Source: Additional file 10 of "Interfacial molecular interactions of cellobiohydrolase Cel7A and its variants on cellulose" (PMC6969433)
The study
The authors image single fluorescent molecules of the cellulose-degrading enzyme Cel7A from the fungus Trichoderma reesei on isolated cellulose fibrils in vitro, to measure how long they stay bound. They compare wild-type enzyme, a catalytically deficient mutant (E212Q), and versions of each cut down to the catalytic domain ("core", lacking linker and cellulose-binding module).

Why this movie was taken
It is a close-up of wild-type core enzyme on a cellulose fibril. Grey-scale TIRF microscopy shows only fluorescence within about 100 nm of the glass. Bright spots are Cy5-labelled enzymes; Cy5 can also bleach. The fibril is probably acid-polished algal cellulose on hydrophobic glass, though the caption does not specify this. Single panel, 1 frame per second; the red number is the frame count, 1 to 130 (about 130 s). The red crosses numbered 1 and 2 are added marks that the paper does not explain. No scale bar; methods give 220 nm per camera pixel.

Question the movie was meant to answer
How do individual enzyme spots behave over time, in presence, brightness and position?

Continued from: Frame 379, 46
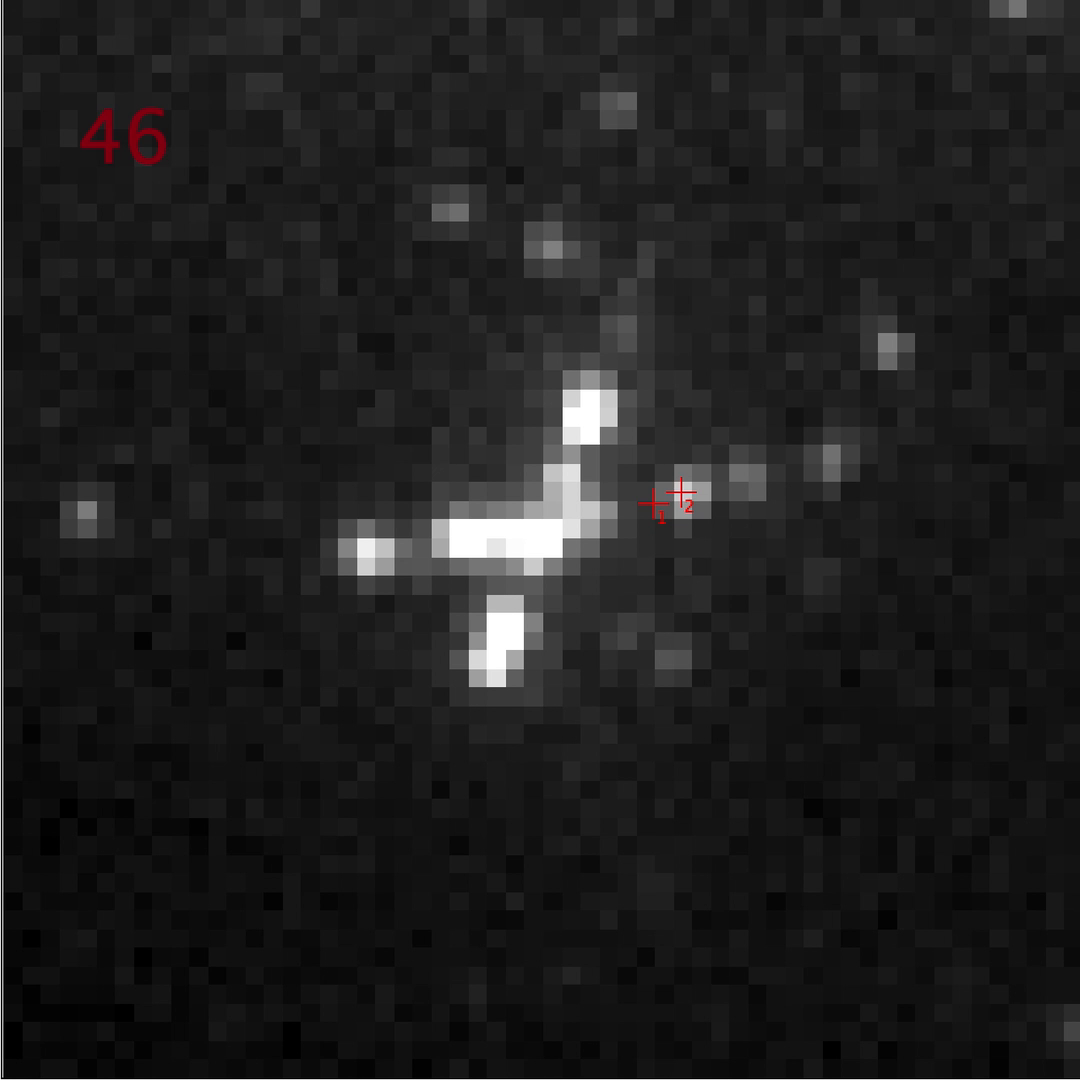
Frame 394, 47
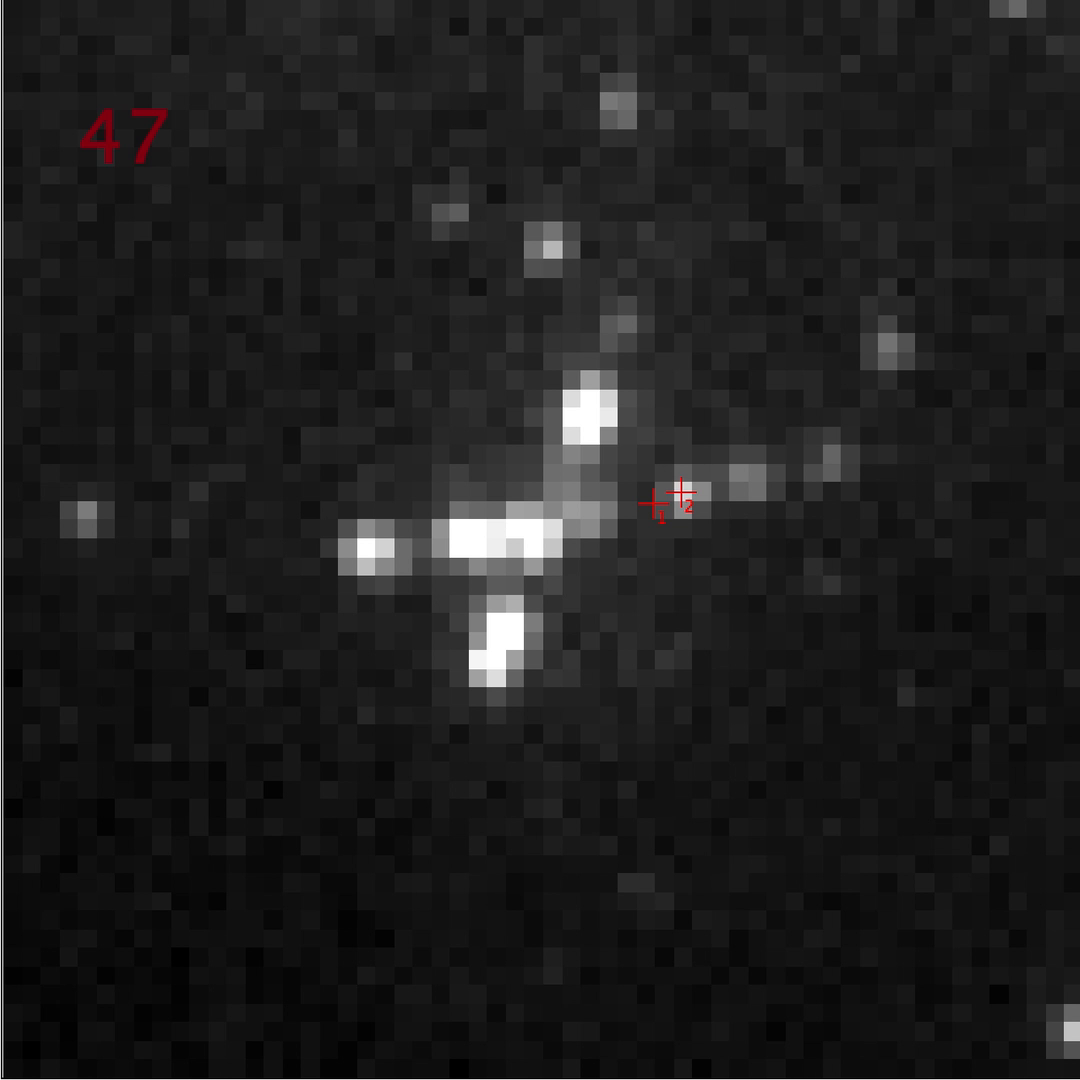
The enzymes in the link between the band's junction and the crossing cluster lose most of their signal within this one second, while the band and the clusters on either side stay bright. The rise seen at 46 s was therefore brief and is now reversing, mainly in the junction and link. Fast loss across several pixels is far beyond what processive cutting could do. A short-lived group of enzymes may have let go, or Cy5 may have gone dark, but a loose stretch swinging away from the glass between two anchored regions also fits. A faint haze beside the link, above the band, hints at such movement, though it could equally be enzymes briefly touching down.

Beside the crossing row, the two dim off-fibril enzymes fade almost to background after at least 4 s, by release or bleaching. The enzymes at mark 2 neither move nor fade further, so that group keeps its hold for now.

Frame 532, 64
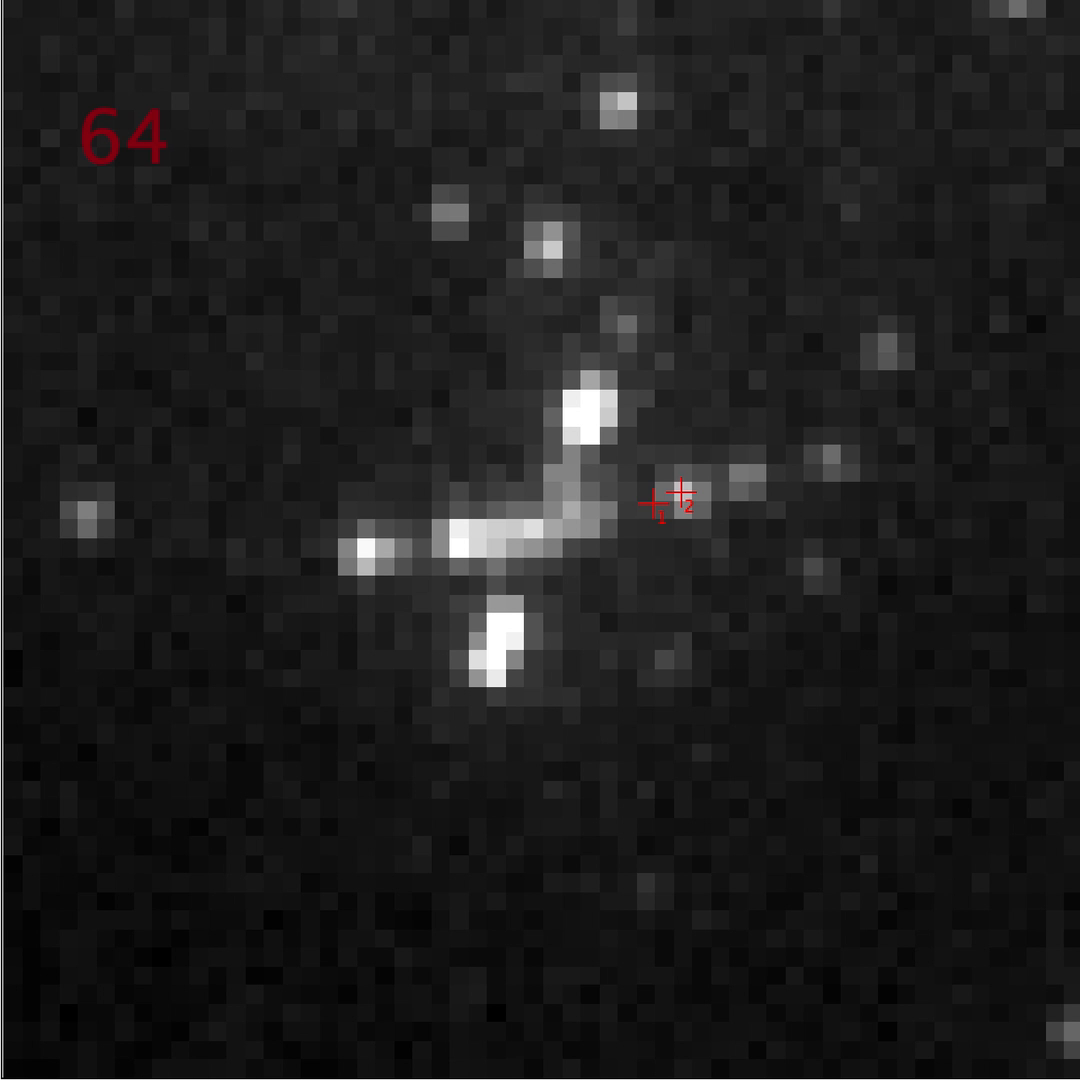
The band's enzymes lose part of their signal by 50 s and then keep shifting in local brightness, while the clusters on either side keep their hold. The brightest part of the band lies near the junction at 49-53 s. At 54-55 s the middle brightens sharply for about 2 s and falls back by 56 s, and by 60-62 s the opposite end, almost 1 µm from the junction, is brightest. Read as one moving group, this would need about 100 nm/s, far too fast for processive cutting, and the middle's signal rises and vanishes in place. Separate gains and losses by binding, release or blinking are more likely. The link stays dim but continuous throughout, without joining the middle's brief rise, so no shared swing of the fibril is seen.

Off the fibril, one enzyme appears at 56 s and another at 58 s at separate sites; each is dimmer a second later and soon gone, probably brief contacts with glass. Signals also return where the two dim enzymes had faded, so blinking or rebinding fits better than permanent bleaching. The enzymes at mark 2 fluctuate without moving.

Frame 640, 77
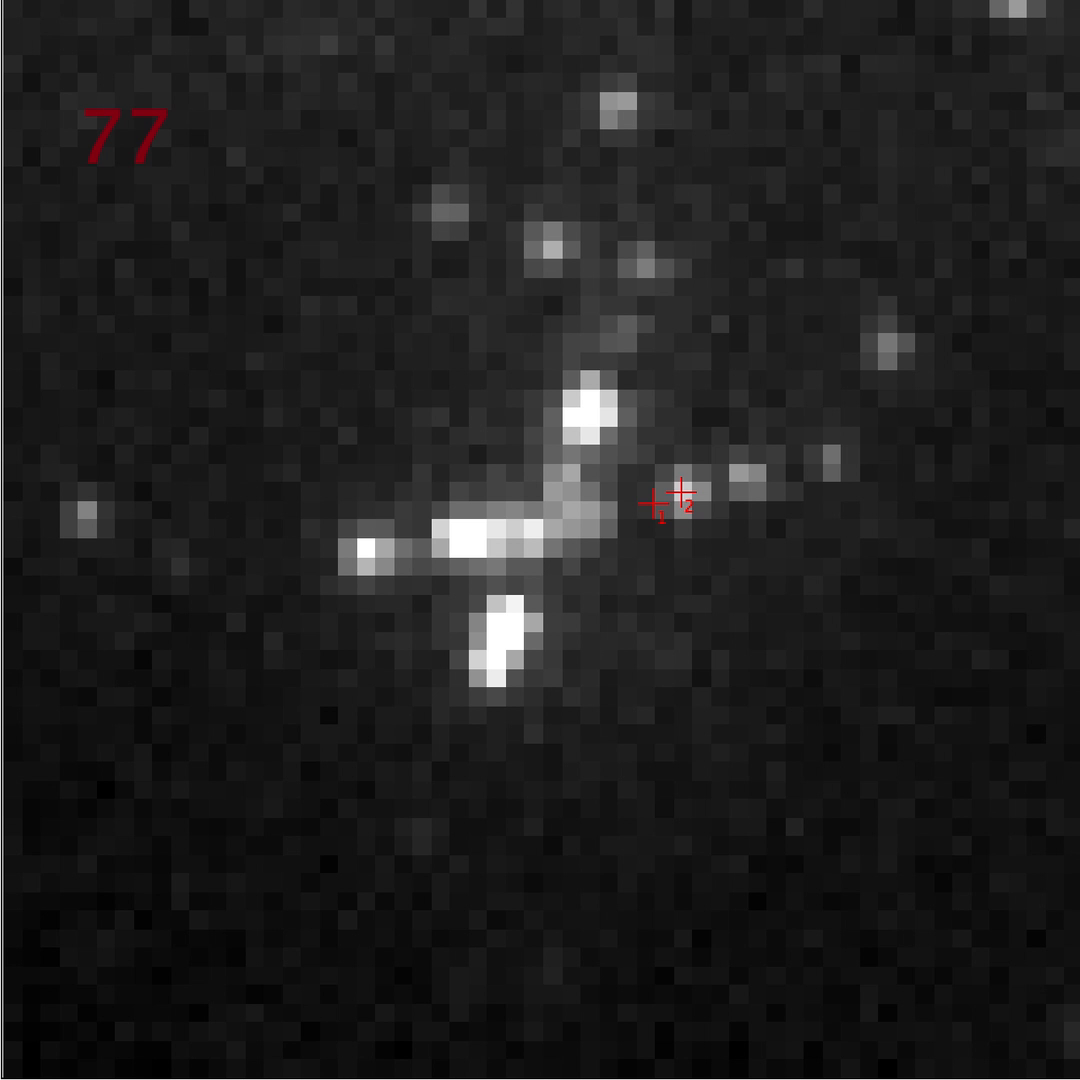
The bound enzymes enter a steadier phase, with a persistent population on the fibril and brief visitors around it. The crossing clusters, the link and the spots in line beyond mark 2 all keep their places. The band's end away from the marks alternates between standing out (64, 68, 72 and 77 s) and blending into a more even band (66 and 74 s). With no peak travelling along it, this fits local exchange or Cy5 blinking better than directed movement.

The enzymes at mark 2 have now stayed in place for 47 s, with the average centre of their signal steady to within about 20 nm, so they do not travel together. In other work most Cel7A molecules bind without moving, and those that do move cover about 39 nm per run at 3.2 nm/s (PMC8390518). A short run by one member of this group could therefore be averaged away.

On the line of the crossing row, past its cluster, an enzyme appears dimly at 77 s where the preceding seconds were dark. Off the fibril, one appears by 68 s near the band's outer end and is gone by 72 s; the two recurrent dim ones fade unevenly and are absent at 77 s, by release or a dark dye.

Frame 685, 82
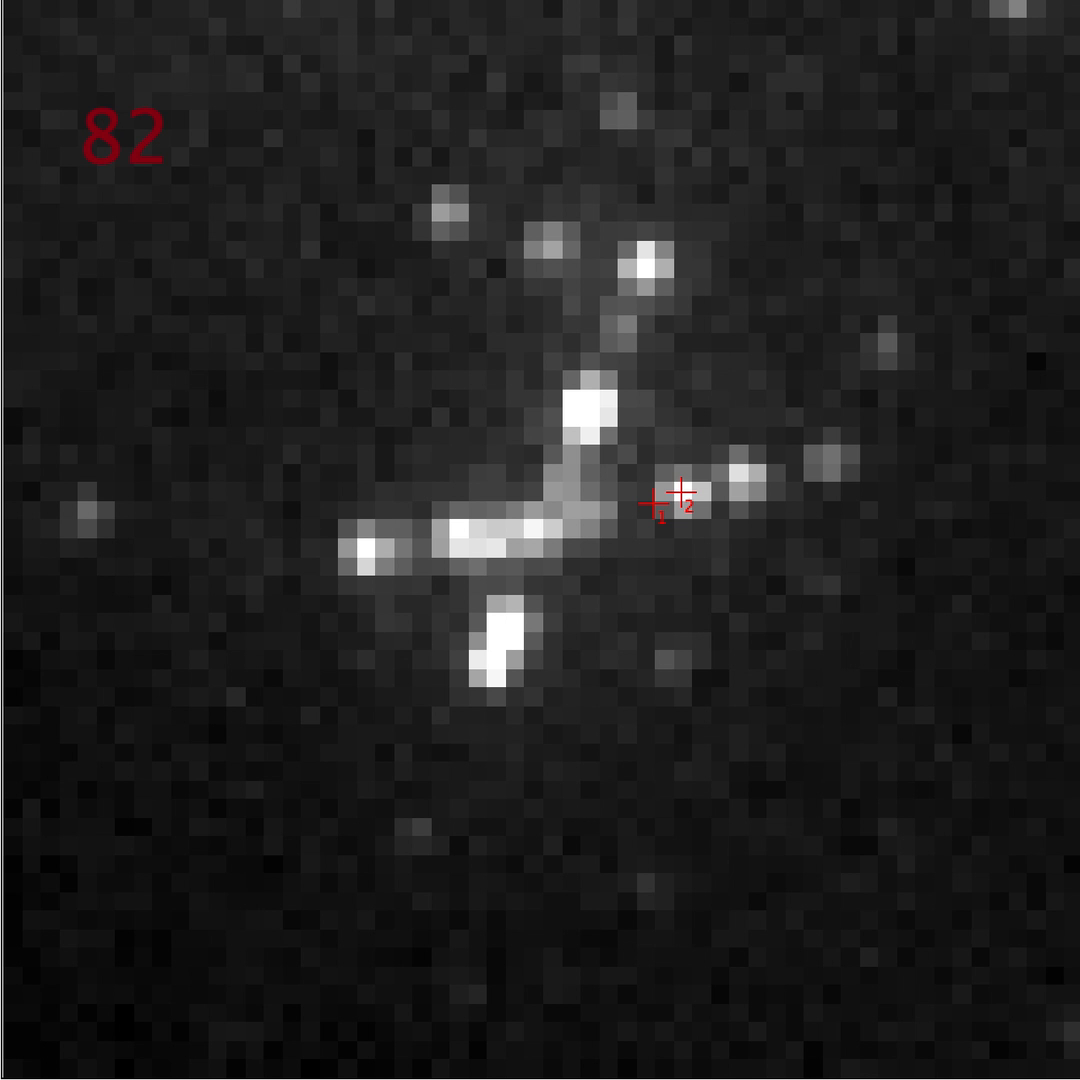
The crossing row's fibril takes on enzyme at a new site, and the gain lasts. On the line of the row, past its cluster on the far side of the junction, the dim spot that appeared at 77 s jumps several-fold by 78 s and holds that level through 82 s. The weak 77 s signal may be the same arrival caught late in that exposure. A faint signal lies between it and the cluster, so the second fibril probably extends this far. The abrupt step and fixed position fit one or more enzymes binding, or dark Cy5 recovering, and not gradual delivery by processive cutting.

The enzymes at mark 2 also brighten from 80 s and stay brighter without moving. Their neighbour along the fibril holds steady until 81 s, then flares at 82 s to about twice its usual signal above background while mark 2 keeps its own, so the flare is probably a new arrival or recovered dye and not a transfer from mark 2.

The band's outer peak weakens modestly by 82 s, a far outlying spot drops at 81 s, and the most distant spot beyond the crossing row fades at 82 s, through release, blinking or bleaching. A dim off-fibril enzyme appears at 80 s and remains. The crossing clusters stay held.

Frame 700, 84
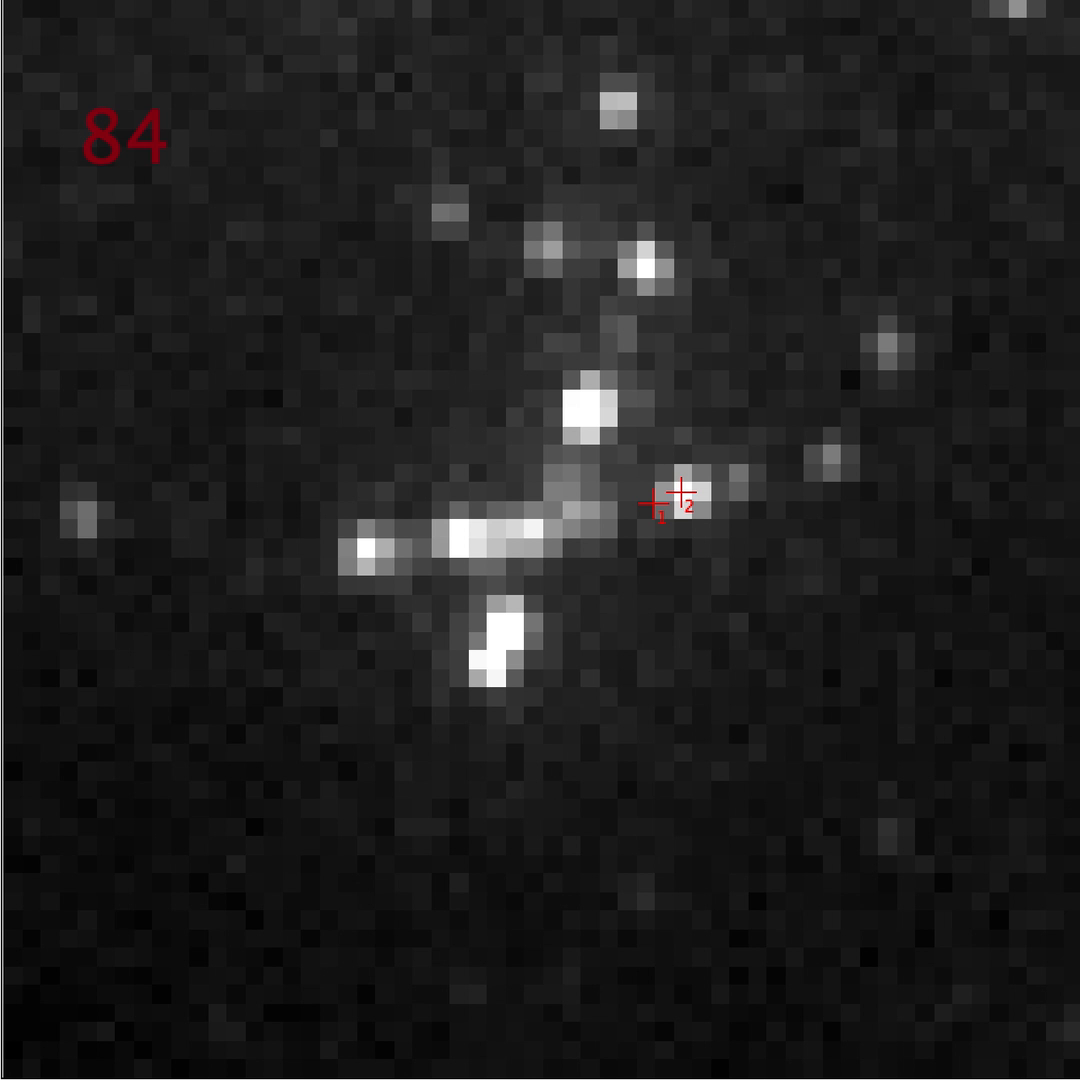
The enzyme that flared beside mark 2 at 82 s does not keep its hold. The neighbour farther along the presumed fibril falls between 82 and 83 s to a dim remnant, a little below the level it held before the flare, and stays there at 84 s. A stay of about a second fits a brief landing, or Cy5 that lit and went dark; the lower remnant suggests that one of the longer-held dyes was lost too. Mark 2 brightens modestly over the same second, so a hop of about 0.7 µm cannot be excluded, but the gain looks smaller than the loss, and mark 2 was already brightening. Processive cutting could not cover that distance.

The enzymes gained past the crossing cluster at 78 s remain, now for about 6 s, while the faint signal between them and the cluster weakens. The most distant spot beyond the crossing row strengthens again by 84 s, so its fading at 82 s was not purely permanent bleaching. The outlying spot in line beyond mark 2 dips at 83 s and mostly recovers by 84 s, and a dim off-fibril enzyme beneath the marks disappears by 84 s. The band and main clusters stay held.

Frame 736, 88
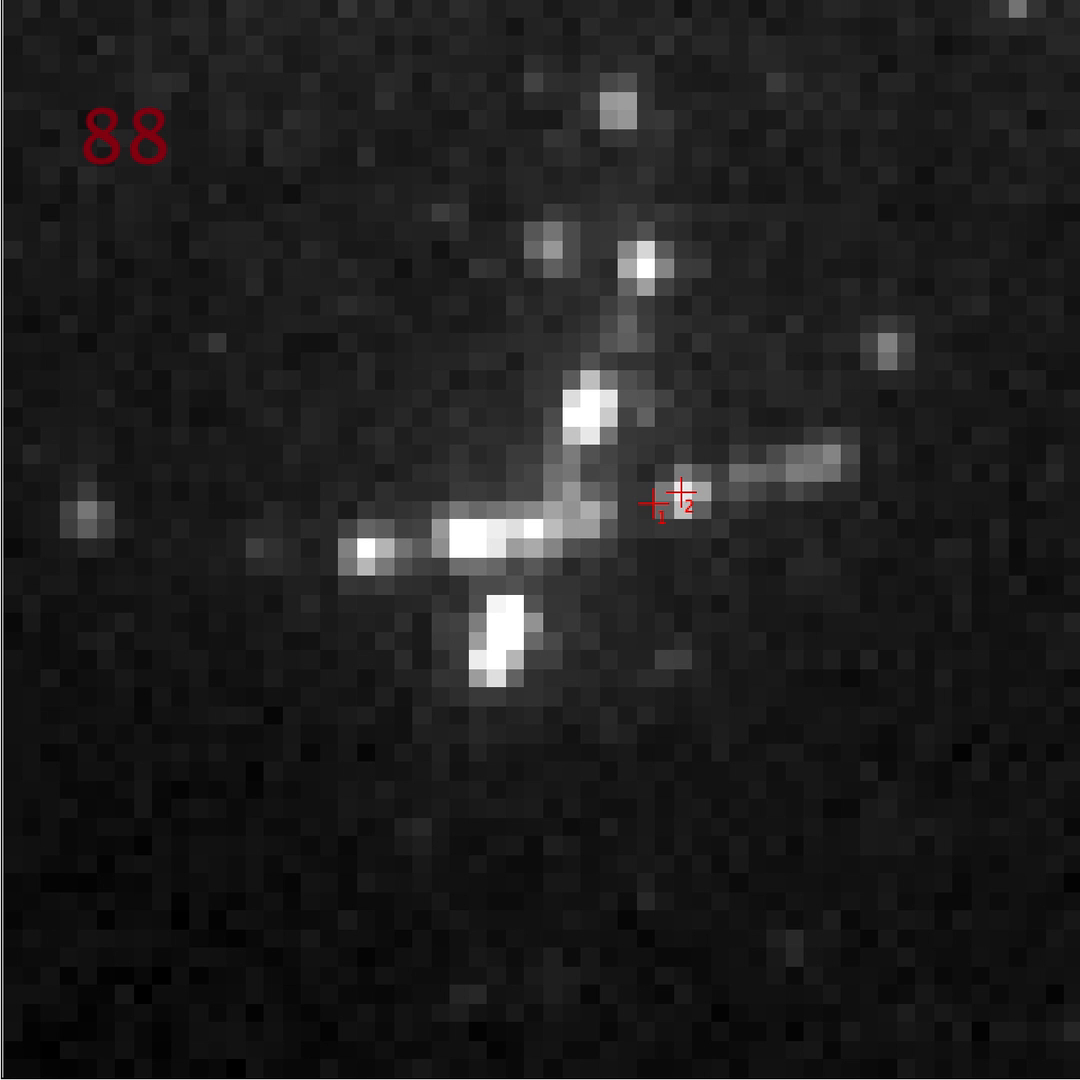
Enzyme now marks the stretch of presumed fibril beyond mark 2, which was dark at 84 s. The gap of about 1 µm between mark 2's dim neighbour and the next outlying spot fills over 86-88 s, first beside the outlying spot and then as a faint, continuous line in the fibril's direction. This strengthens the view that these spots sit on one fibril. The spread is far too fast for processive cutting. Several enzymes may have bound, or one may have slid along the surface during each exposure; a loose fibril end moving nearer the glass could do the same. Mark 2 dims slightly by 88 s without moving, and its loss alone need not supply the line.

The enzymes gained past the crossing cluster at 78 s have now held for about 10 s. The most distant spot dips at 86 s and recovers by 87 s, again fitting blinking or rebinding. A dim isolated enzyme beyond the crossing row, lit without a long break since the start, drops nearly to background at 88 s, by release, bleaching or a dark dye. The main clusters stay held.

